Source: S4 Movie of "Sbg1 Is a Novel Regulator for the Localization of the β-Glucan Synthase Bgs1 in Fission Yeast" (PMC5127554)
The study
The authors characterise Sbg1, a small, essential and previously little-studied protein with a predicted transmembrane helix, in Schizosaccharomyces pombe. They ask where it sits in the cell and what it does in cytokinesis and in building the cell wall and septum.

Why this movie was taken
It is one of the tests of what Sbg1 localization depends on. Living cells express Sbg1 tagged with mEGFP (the only signal, shown in greyscale; brighter means more tagged Sbg1). Left panel, labelled Ethanol: solvent control. Right panel, labelled BFA: cells given Brefeldin-A, a drug used to disrupt protein secretion (10 µM in the methods). The panels show different cells. Treatment was for about 10 min and cells were imaged on a bare slide, so the clock zero is probably not the moment of drug addition. One frame per minute; the printed clock (h:min, right panel) runs from 00:00 to 00:23. Playback 7 frames per second. Spinning-disk confocal; no scale bar in the frames.

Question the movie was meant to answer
Does disrupting secretion change where tagged Sbg1 is found or how bright it is, compared with solvent alone, and if so where in the cell?

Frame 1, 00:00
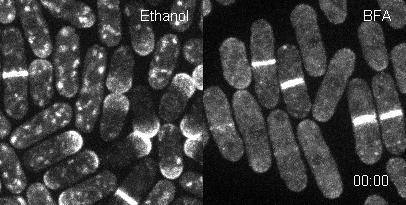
Fission yeast are walled rods that grow at their tips and divide by building a glucan septum across the middle behind a closing actomyosin ring. Membrane proteins for this work enter the ER, pass through scattered Golgi cisternae and travel in vesicles to the plasma membrane, with endocytosis recycling some of them. Sbg1, with its predicted transmembrane helix, would be expected to use this route. Brefeldin-A blocks the Arf activators that keep the Golgi working, so the test is which Sbg1 pools need ongoing traffic.

In solvent, Sbg1-mEGFP occupies three places: many internal puncta, probably Golgi or endosomal compartments; bright bands at division sites; and caps on cell ends. Some caps face each other across recently separated daughters, as expected if new ends inherit Sbg1 from the septum membrane.

The BFA-treated cells already differ at clock zero, consistent with pre-treatment. They have almost no bright puncta, and Sbg1 is spread as a haze through the cell body, perhaps in ER membranes, where untreated cells also carry some Sbg1 (PMC5066963), though this resolution cannot show that. No end cap approaches the solvent ones, but at least two cells keep a faint crescent at one end. Four cells keep intense division-site bands, another has a faint line and one more a barely visible midcell signal. Sbg1 at these surfaces may have arrived before the block; only time will show which pools persist.

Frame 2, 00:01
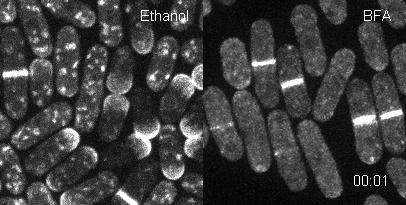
Within a minute the solvent cells have rearranged their internal Sbg1 puncta almost completely. Spots in the long interphase-like cells and their neighbours have new positions and shapes, and few can be matched with confidence. The puncta are therefore mobile or short-lived compartments, or they move in and out of the confocal plane; either fits trafficking organelles, though no marker identifies them. The caps on facing daughter ends and the division-site bands hold their places, so Sbg1 in those surface domains is retained far longer than any one punctum stays put, even if individual molecules exchange.

BFA-treated cells show no comparable churn, because they have few puncta to move: the haze persists and the four strong bands are unchanged. The faint midcell band looks slightly sharper, with dots at its cortical edges, and the second, weaker midcell site also gains contrast, with a cortical spot. The faint crescent at one cell's end brightens too. These weak surface pools were already there at 00:00, so this could be new accumulation or a focus shift, and one frame cannot decide.

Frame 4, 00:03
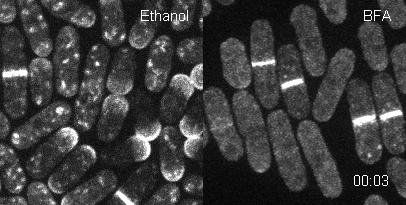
Over these two minutes the established division sites in BFA keep their Sbg1, while the weakest midcell signals lose contrast rather than build up. The four strong bands still span their cells, but the faint band has blurred into a broad, weak zone and the second site's midcell spot has faded close to the haze. The faint crescent at one cell's end peaks at 00:02 and is weaker by 00:03. That weakens my earlier suggestion of new accumulation: a focus shift, or Sbg1 held too loosely to last without resupply, fits better. A few small puncta remain in BFA cells, mainly those with strong bands, so the drug has not removed every internal focus.

Solvent cells keep reshuffling their puncta, while caps on facing daughter ends stay put. Here the pools seem to trade off: many cells rich in puncta have weak or no caps, whereas several recently separated daughters carry bright caps over dim interiors. Sbg1 probably shifts from surface to internal compartments as daughters leave division, perhaps by endocytosis, but no cell has been followed through that change.

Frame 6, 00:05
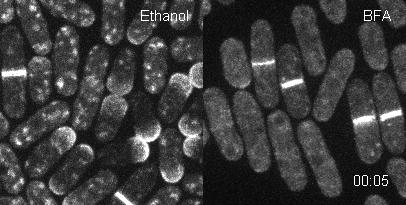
Surface-held Sbg1 in solvent again proves stable while the internal compartments turn over. The puncta regroup each minute, yet the rounded ends of separated daughters keep their caps. One long solvent cell, which I earlier grouped with the interphase-like cells, holds a broad, grainy midcell zone of Sbg1 while puncta change around it. It may be gathering Sbg1 at medial membrane before a tight band forms, or be two abutting daughters; no septum or ring marker tells which.

In BFA, the four strong bands still span the full cell width. That fits Sbg1 lying along septum membrane as well as any ring, so constriction could continue without the band shortening. The weak surface pools behave differently: both faint midcell signals and the crescent at one cell's end have lost contrast against the haze since 00:03, as expected if sparse surface Sbg1 leaves without replacement, though a slow focus change could help. A few puncta still come and go in the band-bearing cells, one appearing near a band and fading within a minute, so some membrane traffic, perhaps endocytic, probably survives the drug.

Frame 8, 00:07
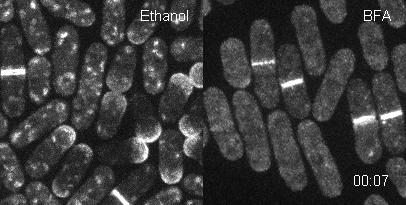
Sbg1 in solvent cells now outlines some internal compartments instead of only filling spots, which suggests it sits in their limiting membranes, as its predicted transmembrane helix would allow. Near one cell's end, a compact bright patch has become a hollow ring within a minute, and smaller rings appear in a neighbour. These could be enlarged endosomes, vacuoles or curved Golgi cisternae, or puncta clustered around an unlabelled vacuole; a focus shift could also expose the hollow centre. Caps on separated daughters stay in place. The long cell's grainy midcell zone has not tightened and now blends into scattered puncta, weakening my idea that Sbg1 was gathering there for a band.

In BFA, three bands remain strong, but the fourth looks thinner and beaded. Part of this is general bleaching, since the haze has dimmed by about a quarter since the start, so an early loss of Sbg1 there is only possible. The faint fifth line sharpens again at 00:07, so its earlier fading was partly focus, whereas the second weak midcell signal has sunk into the haze. One punctum near a band-bearing cell's end persists throughout, so not every remaining focus is short-lived.

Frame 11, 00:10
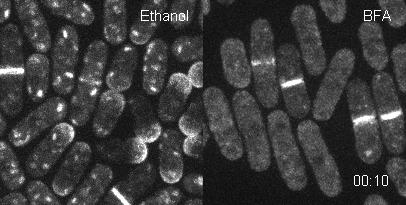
Sbg1 in the long solvent cell has now gathered into a thin line across midcell, first visible at 00:09 and with bright dots at its cortical edges by 00:10. I discounted medial gathering too early at 00:07: a young division site taking up Sbg1 now fits better, with delivery by nearby vesicles a plausible source. A shift in focal plane could still have exposed a line already there.

The internal pool in solvent has also changed. Diffuse clusters and rings have given way to fewer, brighter, compact spots, several of which stay put from 00:09 to 00:10, so turnover is not always complete within a minute. Compartments may be clustering or fusing, though a focus change could contribute.

In BFA no cell gains a comparable line. The thinnest of the four bands has dimmed further and broken into beads, somewhat faster than the haze bleaches, so some loss of Sbg1 there is possible. The other three still saturate the display, which would hide a similar decline, so they cannot be called better retained. The faint crescent on one cell's end has vanished into the haze by 00:09, while the faint fifth midcell line remains visible. Sparse tip Sbg1 thus seems to need resupply more than an established septum does, focus permitting.

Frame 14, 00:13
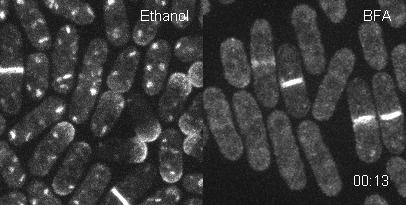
The BFA-treated cell with the weakest of the four bands now shows its Sbg1 line less distinctly. Over three minutes it goes from a beaded line to a broad, weak zone, while the other three bands stay bright. Part of the dimming is general, because the haze and even the solvent caps lose more than a tenth of their signal over the same minutes, and the brightest bands still saturate the display. The broadening is more likely a small focus shift or tilt, or Sbg1 spreading along the membrane without resupply; this signal alone cannot separate them. The faint fifth midcell line is still detectable. The lasting punctum near a band-bearing cell's end has also dimmed.

In solvent, the long cell's midcell line did not tighten: it thinned, then broke into scattered dots, while one bright spot beside it stayed. My young-division-site reading is therefore less secure, although cortical dots could still be a ring seen in section.

Several solvent puncta now last all three minutes while changing shape. One cell's hook-like cluster opens into short parallel bars, suggesting remodelling membrane compartments, possibly Golgi cisternae, rather than constant replacement.

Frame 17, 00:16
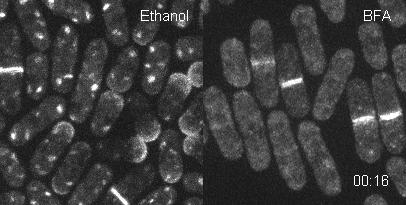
Sbg1 at the weakest of the four BFA division sites is still there as an organised structure. The broad zone seen at 00:13 resolves within a minute into a thin line across the cell and stays a line through 00:16, as a small focus shift or tilt would produce. The site is far dimmer than at the start, but the haze has also lost almost half its signal, so at most part of that is loss without resupply. One of the other three bands, in the cell with the lasting punctum, becomes thinner and about a seventh dimmer by 00:16, more than the haze over these minutes, so loss may not be confined to the weakest site. The remaining two stay bright. No BFA cell gains a new band or tip cap, as expected if new surface delivery is blocked.

In solvent, internal Sbg1 now sits in longer-lived compartments: a bar and adjacent spot in one cell and the bright spot beside the long cell's middle each persist for three minutes while changing shape. That cell's midcell signal remains scattered and forms no line, further weakening my young-division-site reading. Caps and division bands persist.

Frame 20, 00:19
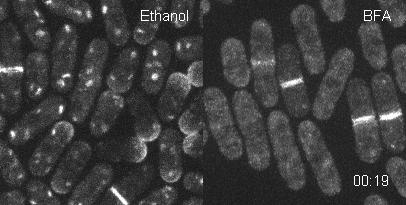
Sbg1 stays put at division sites that have probably had little or no resupply for 19 minutes of BFA. The three strong bands still span their cells, but the one that thinned by 00:16 has not refilled: its width fluctuates with focus while its total signal keeps falling, by about a fifth since 00:13. Solvent bands dim as well, so bleaching probably accounts for much of this. The weakest of the four sites alternates between a beaded line and a blurred zone; it has neither recovered nor vanished, which suggests a small, stably held remainder. Elsewhere the haze persists, with no new bands or caps.

In solvent, one division band now resolves for parts of its length into two thin parallel lines, as expected if Sbg1 lies in the two daughter membranes facing a septum. Earlier saturation could have hidden this, so it need not be a new step. No band in either panel has opened into facing daughter caps, so the movie gives no evidence that BFA stalls separation.

Several solvent compartments can now be followed for all three minutes. One cell keeps a bright spot on each side of its middle while weaker medial spots rearrange into a loose row, either remodelling organelles or early medial recruitment. In another, a diffuse cap becomes patchier, with a compact focus beside it, possibly internalisation, though focus could do the same.

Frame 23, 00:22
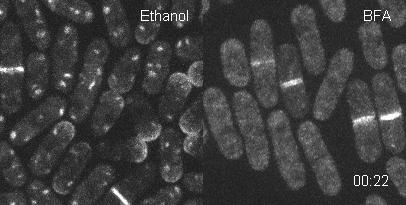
Sbg1 in the long solvent cell is again organising into a discrete compartment, not a division band. Its grainy medial spots at 00:20 give way to one compact spot, which by 00:22 has become a short bar lying along the cell's length, where a septum-associated band should run across it. This further favours a remodelling organelle over my young-division-site reading. The loose medial row in the other cell also stays a pair or cluster of spots and forms no band, so early recruitment there is unproven. Several other solvent compartments, including a bar-and-spot pair, last all three minutes. Caps and bands hold.

In BFA, the weakest of the four sites returns to a thin line, and the strong bands still span their cells, two of them dimming. Established Sbg1 therefore persists despite the drug, while puncta stay rare and no new band or cap forms. The faint end crescent lost early in this panel has not returned, which suggests that tip Sbg1 is not being replenished. The lack of bright caps is weaker evidence: solvent caps sit mostly on recently separated daughters, and the BFA field shows no clear example of such a pair.

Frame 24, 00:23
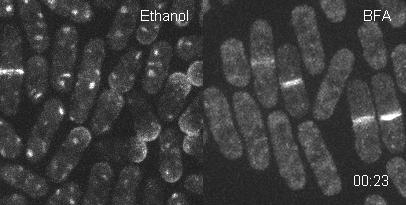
Solvent-treated cells were physically displaced in this last minute, so the main change is not in Sbg1 traffic. Several lower cells swing or shift together on the bare slide, and the lower dividing cell leaves its place; its missing band is not Sbg1 loss. One swinging cell keeps a bright spot near each end, so those compartments travel with it. In its neighbour the cap persists while a spot beside it now appears deeper inside, as internalisation or simple rolling could produce. The long cell's bar compacts to a spot, by remodelling or a changed viewing angle, and still forms no band. In the other cell the medial spots line up as a short dashed line across its middle, where a loose row has sat for several minutes; it could be early recruitment, but one frame after a disturbance cannot secure it.

In BFA, three strong bands hold, though dimmer, and the weakest blurs again. Over 23 minutes, established division-site Sbg1 thus survives with little resupply, while puncta remain scarce, the haze persists and the weakest midcell and tip signals have largely faded. That fits Sbg1 needing secretory traffic to leave the ER and reach its surface sites, but puncta loss preceded the movie, and no new division site was seen forming in BFA or securely in solvent.

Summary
Sbg1 behaves as a membrane protein carried by secretory traffic and held at surfaces where wall is built. In solvent it occupies internal puncta, division-site bands and caps on cell ends, often facing between recently separated daughters. From 00:00 to about 00:07 the puncta rearrange almost every minute, and a few look ring-like. By 00:10 they are fewer and more compact, and from 00:13 about half can be matched from one minute to the next, against a quarter at first. Caps and bands stay in place, but dim by roughly half. The long cell's midcell line at 00:10 did not hold; another cell's medial row aligned only at 00:23. One solvent band resolves at times into two parallel lines, as two septum membranes would. At 00:23 several cells moved physically.

BFA-treated cells start with a diffuse haze, which spares round zones, probably nuclei or vacuoles, and with scarce puncta and no bright caps. All four strong bands remain at 00:23; the thinnest dims most visibly and alternates between a line and a blur, and two others also dim. Weaker surface pools fade: an end crescent is gone by about 00:09 and a second faint midcell signal by about 00:07. A faint fifth line weakens by 00:05 but stays detectable until at least 00:16. No band opens into daughter caps.

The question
Partly answered. BFA-treated cells differ from solvent mainly inside the cell and at the ends: bright puncta are nearly absent and Sbg1 is diffuse, already at 00:00 and still at 00:23. Established division sites largely keep Sbg1 (compare 00:00, 00:10 and 00:23). This fits Sbg1 needing secretion to enter its compartments but not to remain at existing sites, while sparse tip and midcell Sbg1 may need resupply. The movie does not show the puncta being lost, because treatment began earlier, nor whether new sites need delivery, because none formed securely in either panel. The lack of bright caps is weak evidence, since the BFA field has no clear separated daughters. Brightness cannot be compared firmly: the panels hold different cells, bright bands start saturated, the black level rises during the movie, and the BFA haze and solvent caps both lose about half their signal.

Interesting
1. *Weak surface pools fade in BFA while dense bands last.* The end crescent and faintest midcell signal sink into the haze within ten minutes. Septum stage or density may set how firmly Sbg1 is anchored. I am fairly sure of the fading relative to the haze, but focus may contribute, and saturation hides early loss from the strong bands. Unsaturated z-stacks with ring and septum markers, plus FRAP at tips and staged sites with and without BFA, would test it.

2. *Solvent compartments consolidate.* Many mobile puncta give way to fewer, longer-lived spots and bars. This could be Golgi or endosome remodelling, or stress from ethanol, illumination or the bare slide. I am fairly sure of the change in persistence, but bleaching could hide weak puncta. Golgi and endosome markers, with untreated and low-light controls, would help.

3. *Daughter ends retain Sbg1 caps.* New ends probably inherit septum-membrane Sbg1 and clear it slowly, perhaps into internal compartments. Their position is stable, but their dimming looks like bleaching, and their origin and fate are inferred; another study reports enrichment at the old end just after division (PMC5066963). Following cells from septation through regrowth, with photoconvertible Sbg1 and endocytosis mutants, would test this.

